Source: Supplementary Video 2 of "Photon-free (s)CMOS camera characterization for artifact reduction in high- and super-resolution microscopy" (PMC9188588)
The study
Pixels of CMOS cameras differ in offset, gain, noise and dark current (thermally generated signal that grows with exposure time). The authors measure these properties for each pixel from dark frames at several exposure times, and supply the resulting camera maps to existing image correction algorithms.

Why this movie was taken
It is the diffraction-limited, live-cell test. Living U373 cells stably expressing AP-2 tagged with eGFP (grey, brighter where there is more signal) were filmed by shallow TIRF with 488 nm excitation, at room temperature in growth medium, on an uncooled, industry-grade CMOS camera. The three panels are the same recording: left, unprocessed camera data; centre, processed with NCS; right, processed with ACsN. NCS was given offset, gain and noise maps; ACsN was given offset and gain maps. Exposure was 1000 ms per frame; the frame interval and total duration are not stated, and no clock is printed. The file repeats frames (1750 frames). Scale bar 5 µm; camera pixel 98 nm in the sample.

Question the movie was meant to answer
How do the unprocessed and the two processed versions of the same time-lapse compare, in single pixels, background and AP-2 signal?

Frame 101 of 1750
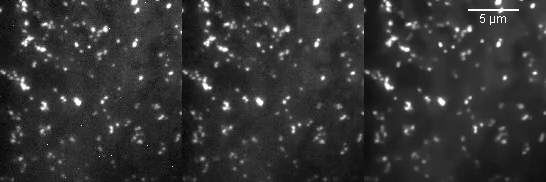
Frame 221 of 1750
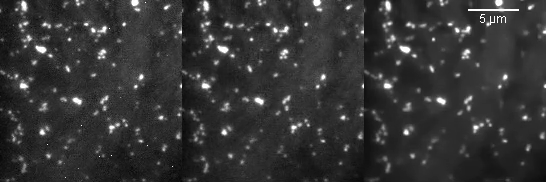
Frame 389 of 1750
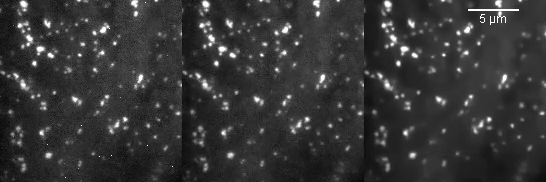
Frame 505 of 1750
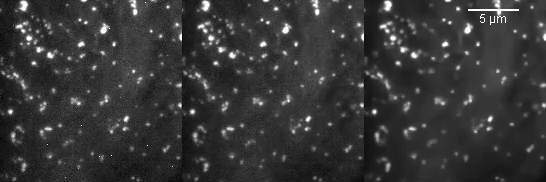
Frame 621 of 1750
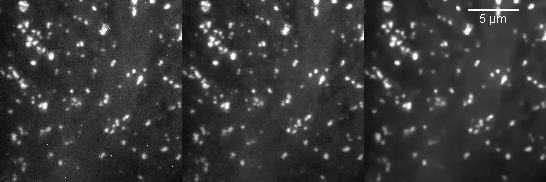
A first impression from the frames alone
Elongated AP-2 assemblies in the right half repeatedly share one orientation, which a dark band in the haze also follows. Seen: different sites at different times stretch along the same lower-left to upper-right diagonal. Examples are the upper-right site (frames 50-100) and the three-spot row that replaces it (150), the hotspot right of centre (300-400, 550-621, 853), the lower-right line (300-350), the right-edge site (993-1099) and upper-right sites (1349, 1449-1499). A dim band in the haze runs roughly the same way around frames 850-1400. The left chain and the upper-left arc run down to the right instead. The notes describe each shape separately but not the common axis. Inference: a shared template such as stress fibres, elongated adhesions or membrane folds may set the direction in which coats are added or lost. A counter-example, a row running down to the right near the right edge (600-650), keeps this tentative.

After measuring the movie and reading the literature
Endocytic clusters share a tilt in one region
In the right half of the field of one living cell, 28 of 46 places with elongated groups of endocytic coat spots point within 30° of the same steep, right-leaning line, where chance would give about 15, but nothing in the recording shows what sets that direction.

AP-2 marks clathrin-coated pits and larger plaques. Many bright assemblies here are short groups of coats, and the first reader felt that those in the right half lean the same way. What could not be tested comes first: there is one cell, no second AP-2 movie, and no actin, adhesion or matrix channel, so the cause is untested.

The tilt itself is there. Giving each place one vote, 28 of 46 right-half places (47 of 83 with finer places) point within 30° of 65°, against one third by chance; the left half is at chance. It holds at three segmentation thresholds and with coarse places. Because the region was chosen after looking, I scanned 72 ways of splitting the field; none of 5000 permutations matched the observed contrast, although the best boundary is diagonal rather than the midline. Raw, NCS and ACsN panels agree, and all three time blocks show it.

The description needs narrowing. The axis is steeper than a diagonal and shifts between about 60° and 82° with method. At the lowest threshold the left/right contrast disappears in two panels. Exceptions are plain, such as the row at frames 610-649. The opposite lean belongs to upper-left chains, not to the left half. Alignment is short range: neighbours 0.34-0.59 µm apart, not 0.6-1 µm.

Optics is an unlikely cause: the smallest isolated spots are nearly round with a near-horizontal slight axis, and blur cannot align resolved pairs, though there are no beads. Drift is under two pixels overall. Synthetic and transposed controls behave.

Two tests of mechanism did not hold up. New spots seemed to appear along the axis, but once a resolved gap and a dark start were required, this was 15 of 31 events and not significant. Early haze predicted later site axes, but later haze did not match earlier sites, and the broad band adds little. So a membrane, adhesion or matrix template is possible, not shown. Stress fibres are not favoured: plaques elsewhere overlap little with them and do not need actin or myosin.

The source paper uses the movie only for hot-pixel correction. The nearest known result is AP-2 accumulation along fibroblast tracks and collagen fibres. What is left is a regional bias in one cell, probably a case of a known kind. Several cells with adhesion, actin and matrix channels, plus beads, would decide.

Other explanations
1. Field-dependent blur or astigmatism (8%). For: right-half components of every aspect ratio lean the same way, a removable cylindrical lens exists for 3D work, and larger isolated left spots also lean 63-72° weakly. Against: the smallest isolated spots have mean-covariance aspect ratio about 1.06, with axes near horizontal (5-18° right, 170-174° left), and 22-25% are rounder than 1.1. Resolved pairs cannot be blur. No beads, so not excluded outright.

2. Stage drift or cell flow (3%). Content moves about 0.8-1.7 px in total, more on the right, towards lower left; too slow to stretch a 1-s exposure. It disqualifies the right-half wander axis (65°).

3. Few long-lived sites counted repeatedly (5%). With 20-px places, 19 of 33 are within 30° of 65° (R=0.49, p=3e-4). Residual: neighbouring places may still share a cause.

4. Post-hoc region (5% as full explanation). 0 of 5000 permutations reach the scanned contrast, but the boundary is not x=91, and nothing extends to the whole cell (whole field R=0.18, p=0.004).

5. Processing or compression (2%). Raw, NCS and ACsN agree and the axis turns on transposition.

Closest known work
Nearest, PMC10431708 (opened by keyword): AP-2 structures in MDA-MB-231 cells accumulate and live longer along tubular fibroblast tracks, as reported earlier along collagen fibres. Same: AP-2 structures following a linear template. Different: the template was imaged. Left as new here: only a shared tilt in half of one U373 field, with no imaged template.

PMC10567576 (opened by keyword): AP2 accumulates at vitronectin-coated nanopillars; curved αvβ5 adhesions align with fibres but are distinct from clathrin lattices. Same: surface shape attracts AP2. Different: engineered or fibre substrates.

PMC6148028 (opened by keyword): αvβ5- and rigidity-dependent plaques, independent of focal adhesions, actin and myosin II. No common axis in passages read.

PMC5511353 (opened by keyword): plaques overlap little with basal stress fibres; weighs against a stress-fibre template.

PMC10225744 (opened by keyword): flat lattices and reticular adhesions form together, opposed by α5β1 at fibrillar adhesions along stress fibres. No lattice orientation in passages read.

PMC10920918 (opened by keyword): focal adhesions convert to reticular adhesions, a possible route to inherited axes; not tested here.

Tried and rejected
Directional addition of new spots: loose test positive (right p=1e-6, left p=0.08); requiring no nearer older spot, right p=1e-4; with a resolved gap p=0.04; also dark beforehand p=0.09. Dropped as a claim. First run gave NaN for one class.
Dark band as partner: upper-right haze 81-82°; coarse site-haze match mostly non-significant; reverse time split fails.
Left half as opposite axis: absent in site votes; only upper-left autocorrelation shows it.
Long rows: no pair bias at 6-10 px, marginal at 10-16 px.
Wander axis: set aside for unequal drift.
Neighbour orientation correlation: absent at 8-15 px, above null at 15-60 px, largely restating the regional bias.
Low threshold: left/right contrast lost in raw and NCS.

